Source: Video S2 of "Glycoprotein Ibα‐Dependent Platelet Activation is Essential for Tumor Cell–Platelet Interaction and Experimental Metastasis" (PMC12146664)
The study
The authors inject B16F10 mouse tumor cells into the blood of mice and compare wild-type mice with mice altered in GPIbα or platelet PKCα, following platelets and tumor cells in culture and in the living lung.

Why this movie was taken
It belongs to a set of spinning disk intravital recordings of the live lung after intravenous injection of B16F10 cells. File order and the roughly 5 min clock suggest the recording listed as 5 minutes after injection in a 10aa-/- mouse (GPIbα lacking residues at the end of its cytoplasmic tail). This is unsure: the frames carry no genotype label, and a wild-type or 6 h recording cannot be excluded. Red is the platelet (thrombus) signal; green is most likely the GFP-labelled B16F10 cells. The faint purple-white signal is not explained in the text available. Single panel; the printed clock runs from 0 to about 5 min 2 s, with 217 frames (about 1.4 s apart if evenly spaced). Scale bar 10 µm.

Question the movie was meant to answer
Where is the platelet signal relative to the tumor cells in the living lung, and does its amount or position change during the recording?

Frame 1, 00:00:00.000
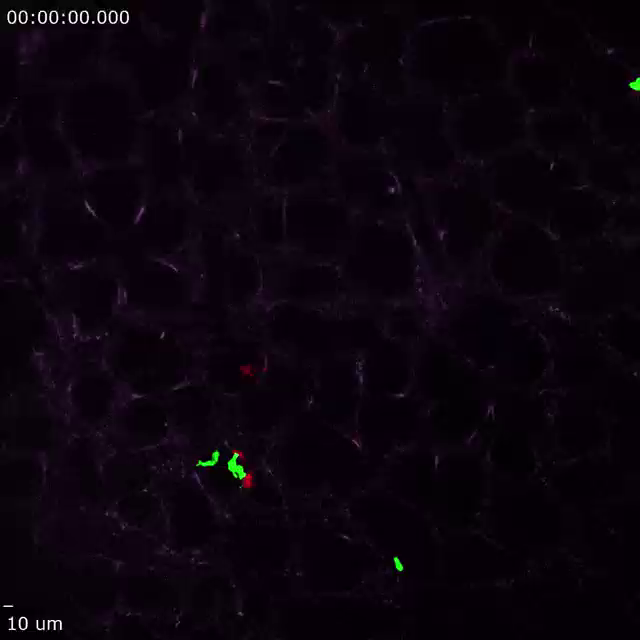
The lung's alveoli are air spaces wrapped in capillaries only a few micrometres wide, so tumor cells entering from a vein meet their first narrow filter here. Here the alveoli are probably the dark rounded spaces, and the faint unexplained signal traces the walls between them. In other studies, arrested tumor cells activate platelets, partly through thrombin, and the resulting platelet coat can shield them from shear and natural killer cells and help them stay. GPIbα is the platelet receptor for von Willebrand factor; its cytoplasmic tail binds 14-3-3 and passes on activation signals. If this is the 10aa-/- mouse, the recording tests how platelets gather around tumor cells when the end of that tail is missing.

At the start, a few tumor cells (presumably the GFP-positive B16F10) lie in the alveolar walls, stretched and bent as if moulded by capillaries. Platelets are already next to one of them, in a small patch at each end rather than a complete coat. Its close neighbour and the more distant tumor cells have no obvious platelet signal, so contact is selective. A dimmer platelet patch sits about 100 µm away with no tumor cell visible beside it. One frame cannot show whether these platelets are firmly attached, accumulating or passing.

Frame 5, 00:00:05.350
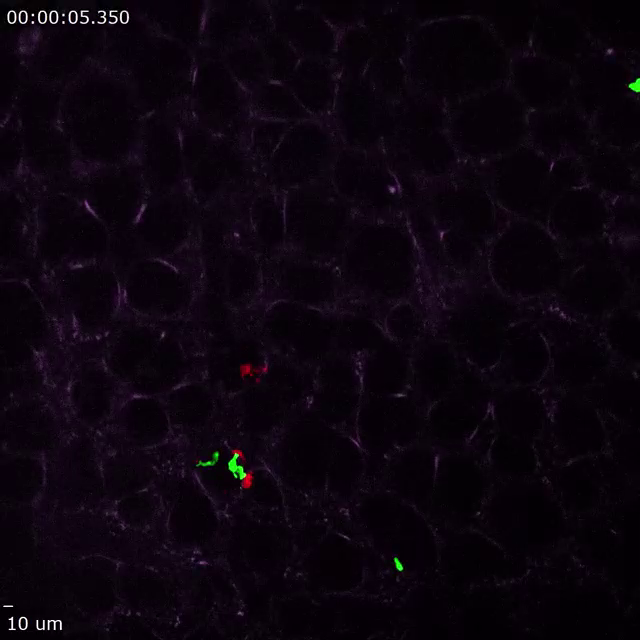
The platelets beside the tumor cell are held in place rather than passing: both patches stay at the same two ends of the cell for more than 5 s. Free platelets in flowing lung capillaries would normally cross this distance in a second or so, so these are probably adherent, bound to one another, or trapped where the tumor cell blocks flow. The frames cannot separate these options. The tumor cells also stay put, consistent with mechanical arrest in capillaries.

The distant platelet patch persists too, without a visible tumor cell. It looks broader and stronger within the first second or so, then holds steady, so a shift in focus is as likely as new recruitment. The neighbouring tumor cell's GFP signal rises and falls between frames while its outline stays the same, probably because breathing or heartbeat moves it through the focal plane. A faint platelet speck may now mark its outer tip, too little to call a new attachment.

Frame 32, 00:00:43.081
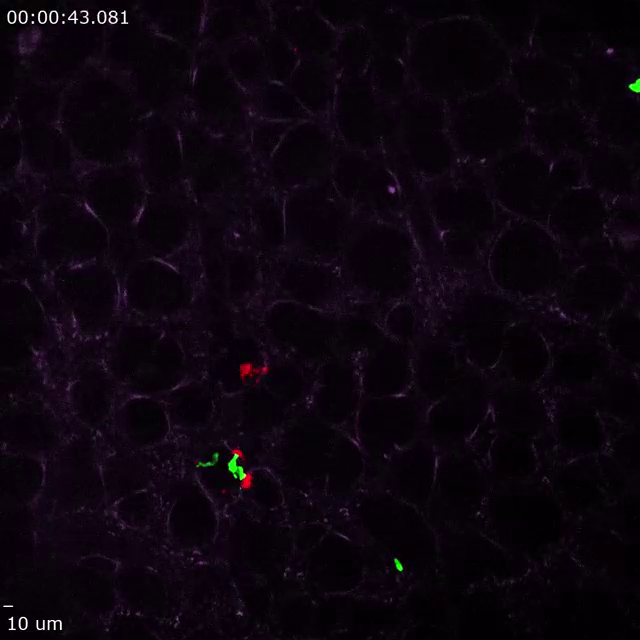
The platelets stay anchored and do not clearly build up. Over about 38 s the patches at the two ends of the tumor cell keep their position and roughly their size, and the tumor cell does not shift or change shape. That is too long for platelets drifting past, and argues for adhesion or stable trapping, with little net recruitment. Growth at a slower pace, or platelets exchanging one for another within a patch, would not show here.

The neighbouring tumor cell probably does have slight platelet contact: the speck at its outer tip recurs while the cell's own signal rises and falls with focus. A second speck, about 25 µm from the larger lower patch, was hardly visible in the first 5 s, is clear at about 0:14 and then comes and goes. It is small enough to be one or a few platelets, and its return to the same place suggests that it is held and moves in and out of focus.

The distant patch swings almost threefold in signal, often from one frame to the next. It already reaches its present strength at about 0:14 and falls back several times, so its brightness now is a phase of this swing, not steady recruitment.

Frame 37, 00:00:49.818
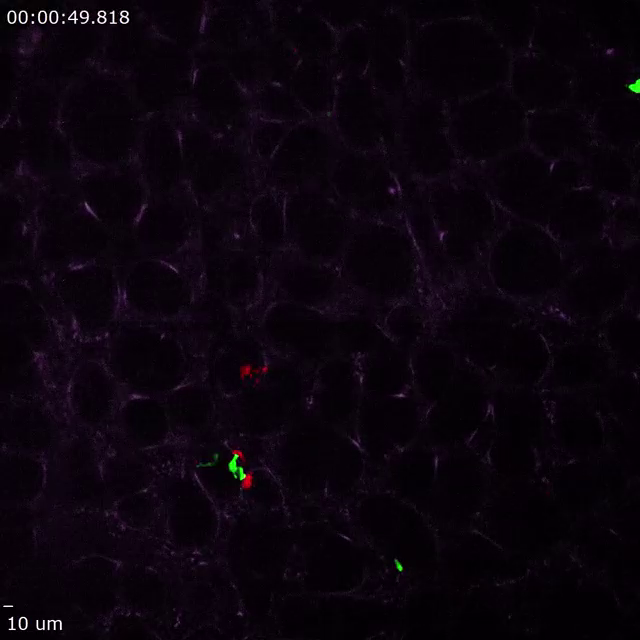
The platelet and tumor cell arrangement does not change over these 7 s. The platelets keep their two patches at the ends of the same tumor cell, neither spreading along its sides nor breaking away, which again points to stable adhesion or trapping with little net recruitment.

The neighbouring tumor cell's GFP signal brightens twice, about 4 s apart, and the distant tumor cell toward the lung region below looks fuller at the same moments. Separate cells changing together strengthens the case for tissue motion through the focal plane, probably from breathing sampled at this frame rate, rather than any change in the cells.

The speck near the lower platelet patch is no longer clear, so my earlier suggestion that it was newly caught is weak; it may have moved on or simply left focus. The distant platelet patch looks dimmer and more broken up but keeps its place, so platelet loss cannot be told from focus.

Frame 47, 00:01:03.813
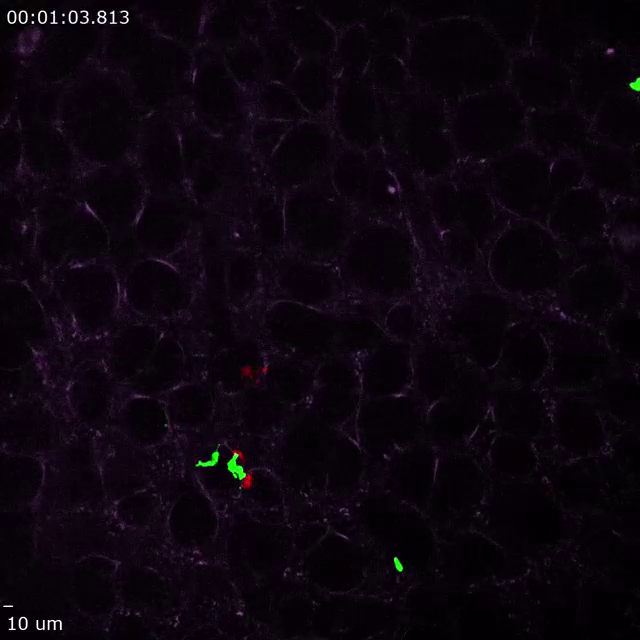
The platelets keep the same two anchored patches on the tumor cell for another 14 s, with no clear growth, spread or loss, so any net recruitment remains too slow to see here.

The distant platelet patch now looks stable too. It dims when the neighbouring tumor cell brightens and recovers when that cell fades, several times over, and the platelets on the main tumor cell weaken slightly at the same moments. Platelets would not dissolve and re-form in step with a cell about 100 µm away. Breathing motion explains this better, either because platelets and tumor cells lie at different depths or because their signals are recorded at different moments of the breath. This makes the platelet loss I left open earlier unlikely.

In its bright phases, the neighbouring tumor cell shows a thin extension at its inner tip, probably a fine process or a strand squeezed into a capillary. It recurs with focus, so it is not new outgrowth. A tiny GFP-positive speck farther along the alveolar wall also recurs; it may be a shed tumor fragment, as reported in other lung imaging, but no shedding is seen here.

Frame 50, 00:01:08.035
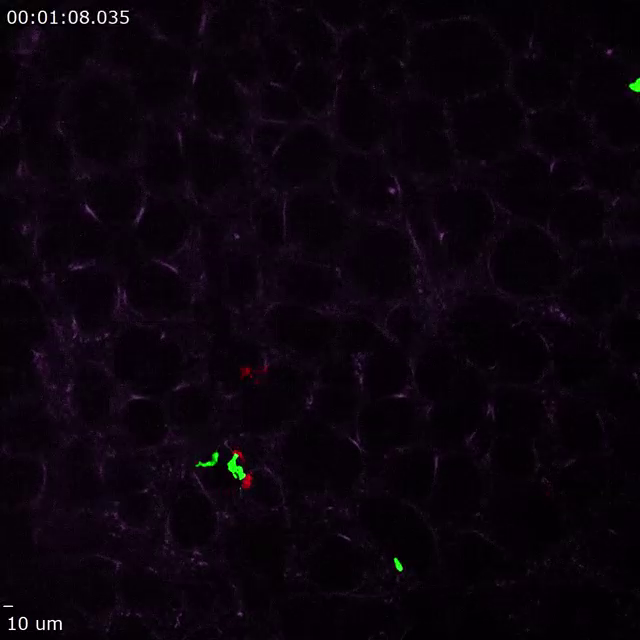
The platelets remain anchored at the two ends of the same tumor cell, with no net gain or loss over these 4 s. About 1.4 s in, the neighbouring tumor cell nearly disappears, the platelet-bearing cell looks thinner and the distant platelet patch brightens; by the next frame the tumor cells are back at full signal. So fast a reversal fits tissue motion through focus.

The platelet patches on the tumor cell strengthen as its GFP signal thins, together with the distant patch about 100 µm away. Separate platelet deposits changing together while the tumor cells change the other way suggests that the two signals catch the breath at different moments, though different depths could add to it. One optical plane could still miss platelets above or below the cell, so "two end patches" is a minimum estimate of contact.

The platelet speck near the lower patch is faintly visible again, so it more likely left focus earlier than moved on. The distant patch and the neighbouring cell are both dimmer at the end, so their alternation is not strict.

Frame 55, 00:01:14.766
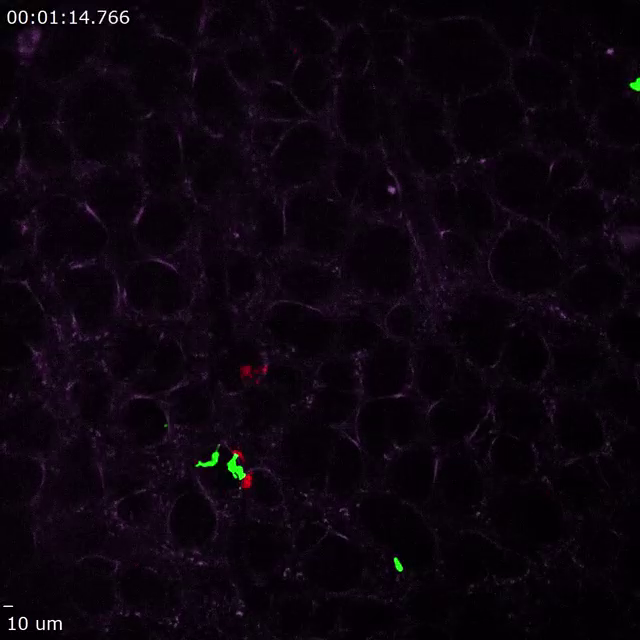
The platelets hold their patches on the tumor cell with no net gain or loss, and the small platelet speck near the lower patch now looks anchored too. It returns to the same spot about 4 s apart, each time with a dimmed neighbouring tumor cell and a bright distant platelet patch.

The lung seems to pass through three states in turn, about 4 s apart here. In one, the distant platelets are strong and the neighbouring tumor cell is dimmed; in another, that cell is bright and shows its thin process, as now, with the GFP-positive speck and the alveolar walls clear; in the third, it is still fairly bright and the distant platelets are at their dimmest. The platelet deposits rise and fall together, and so do the tumor cells, but the two groups are out of step, so their alternation is not strict. Breathing in an anaesthetised mouse is usually faster than this, so the 4 s rhythm is probably breathing sampled slowly.

At matching phases the platelet patches look nearly the same, which is better evidence for little net recruitment than comparing arbitrary frames.

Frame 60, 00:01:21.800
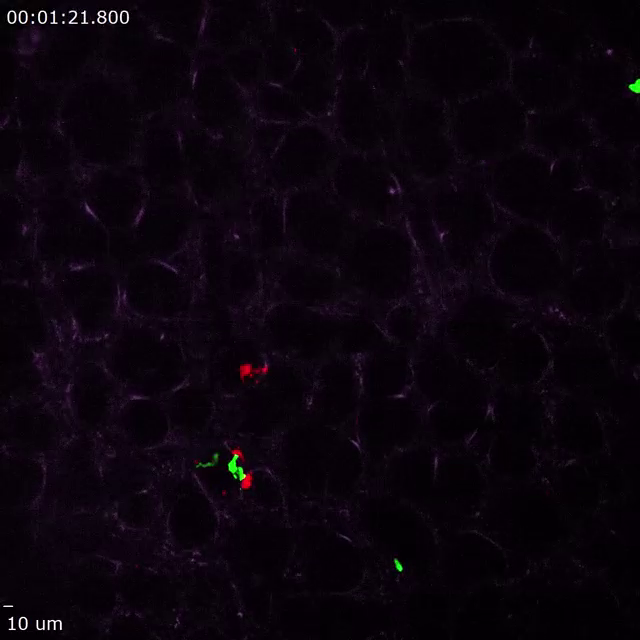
The platelets keep their hold on the tumor cell through another 7 s, with no clear gain or loss in either end patch. The lung is still moving through focus: as the neighbouring tumor cell dims and loses its thin process, the distant platelets sharpen and the outlines of several alveoli change too. A shift shared by cells, platelets and alveolar walls is hard to explain by anything other than tissue motion.

The neighbour's process and the GFP-positive speck appear when that cell is bright and the distant platelets are dim, and this state returns about every 2.8 s here instead of every 4 s. The sampled rhythm is therefore irregular, as expected if the frames catch a faster breath at changing phases.

The platelet speck at the neighbour's outer tip remains visible as that cell's GFP fades, which supports a small, real platelet deposit there, though one plane cannot prove contact. The isolated speck near the lower patch returns to its old place, so it is probably held too.

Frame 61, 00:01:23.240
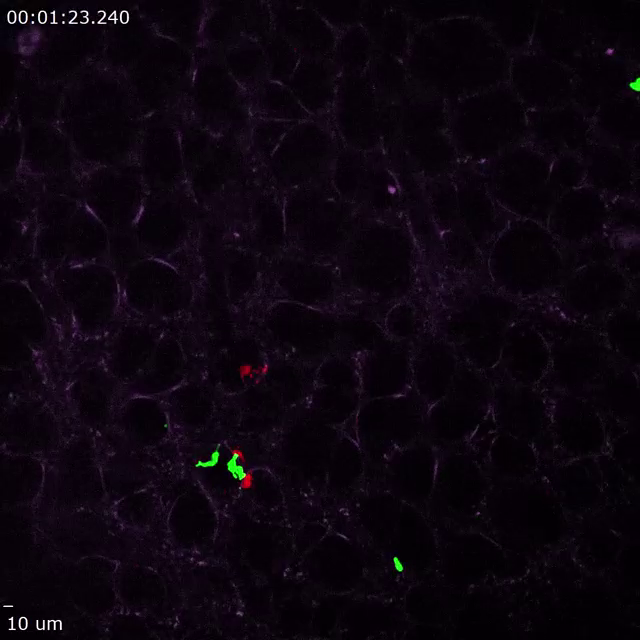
The platelets stay attached or trapped at both ends of the tumor cell over this 1.4 s step, with no sign of recruitment or release. The lung has returned to its other focal state: the neighbouring tumor cell regains full GFP signal and its thin process, the GFP-positive speck reappears against the same alveolar wall, and the distant platelets dim. A cell could not rebuild the same process this fast, so it is a standing part of the cell, probably lying in a narrow capillary branch.

All the platelet deposits weaken together in this state. The isolated speck is almost gone, the speck at the neighbour's outer tip is fainter, and both patches on the main tumor cell look slightly weaker, as does the patch about 100 µm away. Such a shared change fits one breathing motion acting on every deposit better than separate losses. The platelet signal may catch a different moment of the breath from the GFP, or the platelets may lie a little deeper or shallower. The tip speck remains a likely but unproven contact.

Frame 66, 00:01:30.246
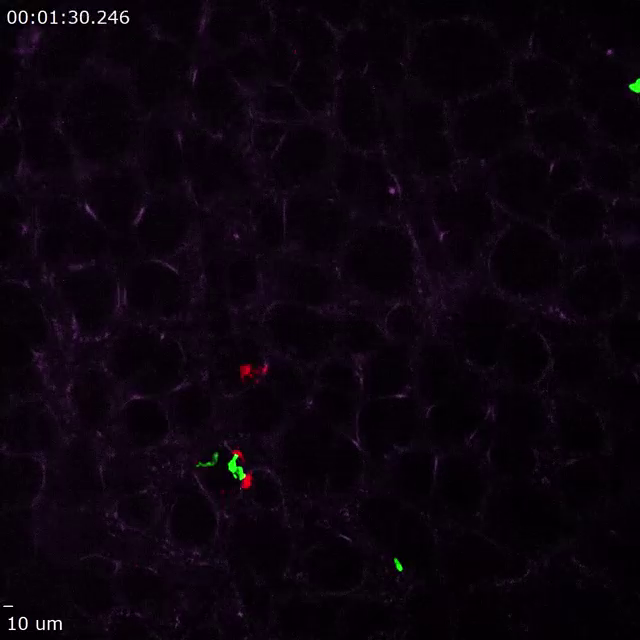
The platelets remain held at both ends of the same tumor cell for another 7 s, with no clear recruitment, release or spread along its sides. When the lung returns to a similar phase, as at about 1:24.7 and now, both end patches have nearly the same size and position, so any net growth is still too slow to see.

The isolated platelet speck near the lower patch stays at one spot, clearest at 1:24.7 and now and fainter between, which strengthens the case that these few platelets are held there. In these phases the platelet-bearing cell's lower part looks narrower and split into lobes, probably a thinner slice through a cell moulded by its capillary, since it regains its full outline within 1.4 s.

The tissue now alternates on every frame, with the neighbour and the distant tumor cell thinning together, as expected if breathing is sampled about twice per apparent cycle. The true breathing rate cannot be read from this.

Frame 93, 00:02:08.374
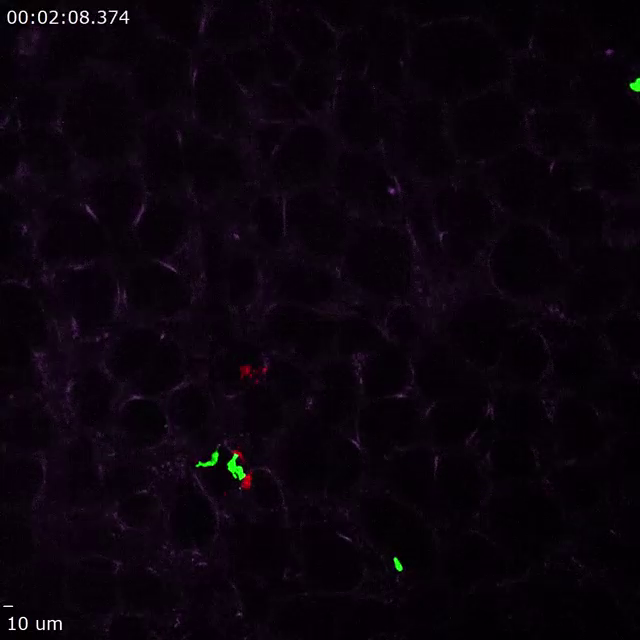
The platelets stay fixed at both ends of the tumor cell for another 38 s, so this contact has now lasted over two minutes without clear net growth, loss or spread along the cell. At similar phases (1:30 and 1:55, or 1:37 and now), the end patches have nearly the same size and position. The distant patch looks dim and broken up now, much as it did at 1:37, and was strong again at 1:55, so it is not visibly dissolving.

In other studies, single GPIbα–von Willebrand factor bonds break within seconds or less, and firm hold usually needs activated integrin αIIbβ3. These platelets are therefore probably held by integrins or fibrin, or wedged in a blocked capillary. Blocked flow could also explain the lack of growth, by delivering few new platelets. Without a genotype label, this cannot be credited to the GPIbα tail.

The tumor cells remain arrested. The neighbour's thin process comes and goes with focus and looks a little stronger in bright phases after about 1:40, with its tip in the same place. That could be a small focal shift or cytoplasm entering the process.

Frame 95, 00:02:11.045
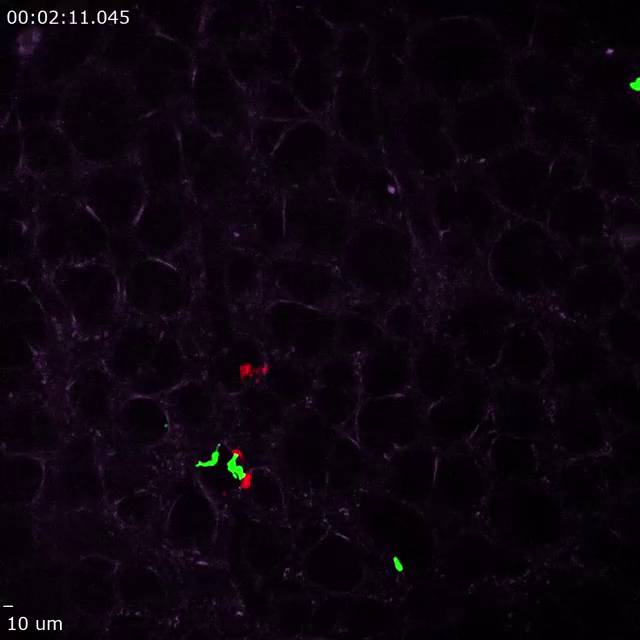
The platelets remain held at both ends of the tumor cell, with no clear net recruitment or release over these 2.7 s. The lung first moves to the phase where the neighbouring tumor cell fades and the distant platelets strengthen. Then the neighbour regains its full signal and thin process while the distant platelets stay strong. The isolated platelet speck, the neighbour's tip speck, the GFP-positive speck and many alveolar walls are also clear now, so focus explains this better than several deposits growing together.

Bright tumor cells and strong platelets can thus appear in the same frame. They may lie at overlapping depths, or the channels may be recorded one after another at different points of the breath. With both sharp, platelets still cover only part of the main tumor cell and only a tiny point of its neighbour, which supports selective contact, though surfaces above and below this plane remain unseen.

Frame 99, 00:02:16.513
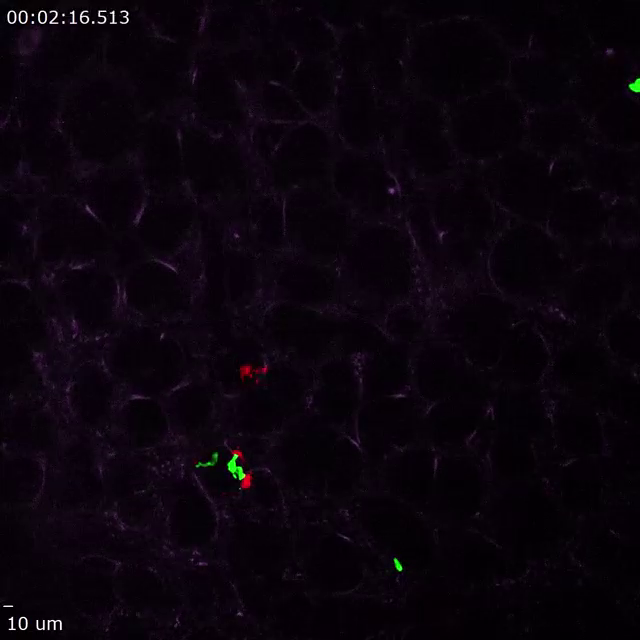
The platelets keep both end patches on the tumor cell for another 5.5 s, with no clear recruitment, release or spread. The tumor cells remain arrested, and the neighbour's thin process and the GFP-positive speck disappear, return and disappear again together as the tissue moves.

The platelet and GFP signals do not follow one shared rhythm in this stretch. While the neighbouring tumor cell is bright, the distant platelets are strong, then dim, then strong again; while it is faint, they are strong once and weaker now. This favours the channels being recorded at slightly different moments of the breath, though differing depths may also contribute. A single frame may therefore join platelets and tumor cells from slightly different tissue positions, so fine contacts such as the neighbour's tip speck stay uncertain.

The isolated platelet speck is clear at first whether the neighbour is bright or faint, and weak only now, so it does not need a dim neighbour to be seen. Its repeated return to one place still suggests it is held.

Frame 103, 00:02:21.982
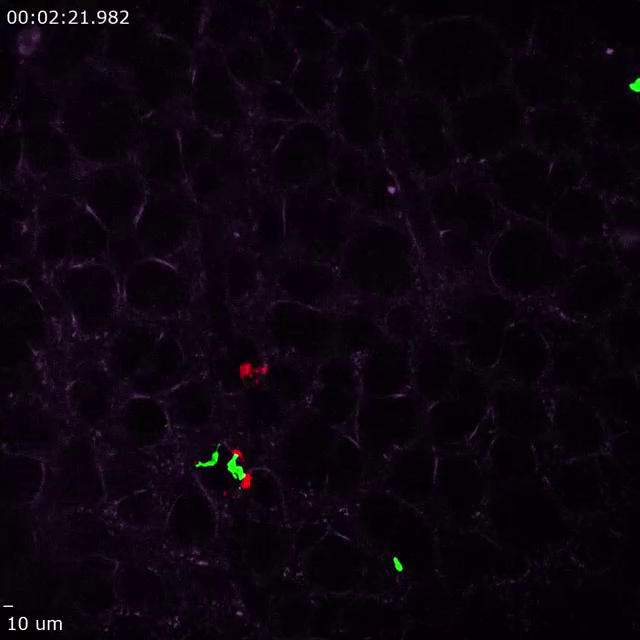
The platelets stay held at both ends of the tumor cell, and this stretch tests that better than most because the lung is nearly steady. After the neighbouring tumor cell regains its full GFP signal and thin process, it keeps them for three frames in a row, with the GFP-positive speck beside the same alveolar wall and the distant platelets strong. With so little focal change over almost 3 s, the end patches neither grow nor shrink, which supports little net platelet recruitment on this timescale.

The isolated platelet speck now stays in one place for about 4 s without a break. Freely flowing platelets would be gone by then, so these few are probably held, or stuck in a capillary with little flow.

The frame-by-frame alternation has paused. Probably the camera is now catching breaths at nearly the same phase, though a pause in breathing would look alike. The neighbour's tip speck remains faint, so that contact is still unproven.

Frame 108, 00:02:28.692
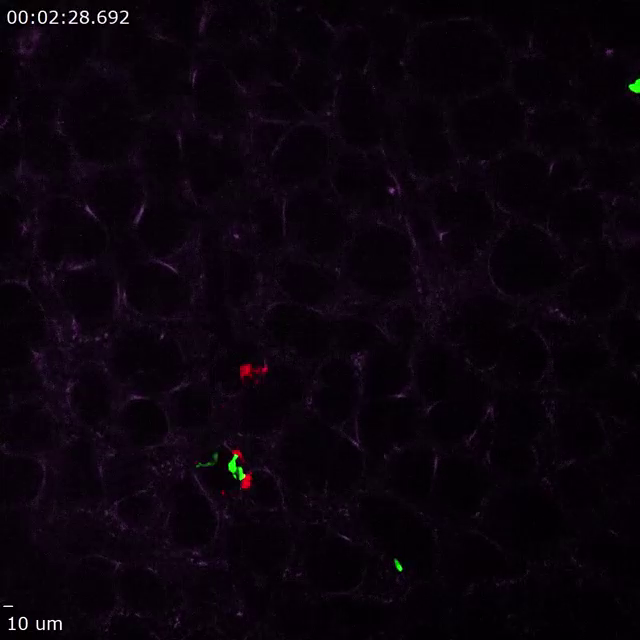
The platelets remain held at both ends of the tumor cell, and two successive motion cycles show no net recruitment or loss. The steady spell has ended. The tissue now runs through three states about every 4 s: neighbouring tumor cell and distant platelets both strong, then that cell strong with the platelets dim, then the cell faint with the platelets strong. Each state in the second cycle closely matches its partner in the first, including the main tumor cell's split lower part when the neighbour fades.

Here the platelet and tumor cell signals share a period but are out of step. The isolated platelet speck dims with the distant platelets both times, and the lower end patch looks slightly smaller then. Separate platelet deposits weakening together is expected if the platelet channel samples a different moment of the breath, though depth differences could add to it. The speck moves only a couple of micrometres and keeps returning, so those platelets are probably held.

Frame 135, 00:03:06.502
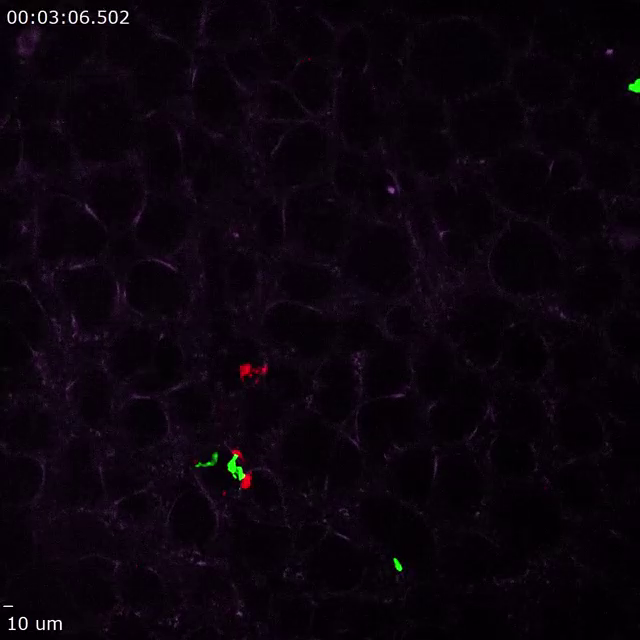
The platelets stay held at both ends of the tumor cell for another 38 s, so this contact has now lasted just over three minutes without clear net growth or loss. At matching phases of the lung's motion (2:28.7, 2:53.9 and now, with the neighbouring tumor cell fainter and the distant platelets strong), both end patches keep nearly the same size and position. The isolated platelet speck also returns within a couple of micrometres of its old place.

In other mouse models, thrombi at a fresh vessel injury often grow and partly shed within a few minutes. Such a steady deposit suggests that most recruitment here was over before recording began, or that few new platelets reach these capillaries. The frames cannot tell these apart, or show whether the GPIbα tail matters.

The tumor cells remain arrested with no sign of crawling. That is expected, since leaving the vessel usually takes hours or longer. The neighbour's thin process is not quite constant: in its bright phases it carries about half again as much GFP signal at 3:01 as at 2:30, while its tip stays within a micrometre and the cell body keeps its area. Either cytoplasm is filling a strand already in place, or the tissue is slowly settling through focus; the process is not advancing.

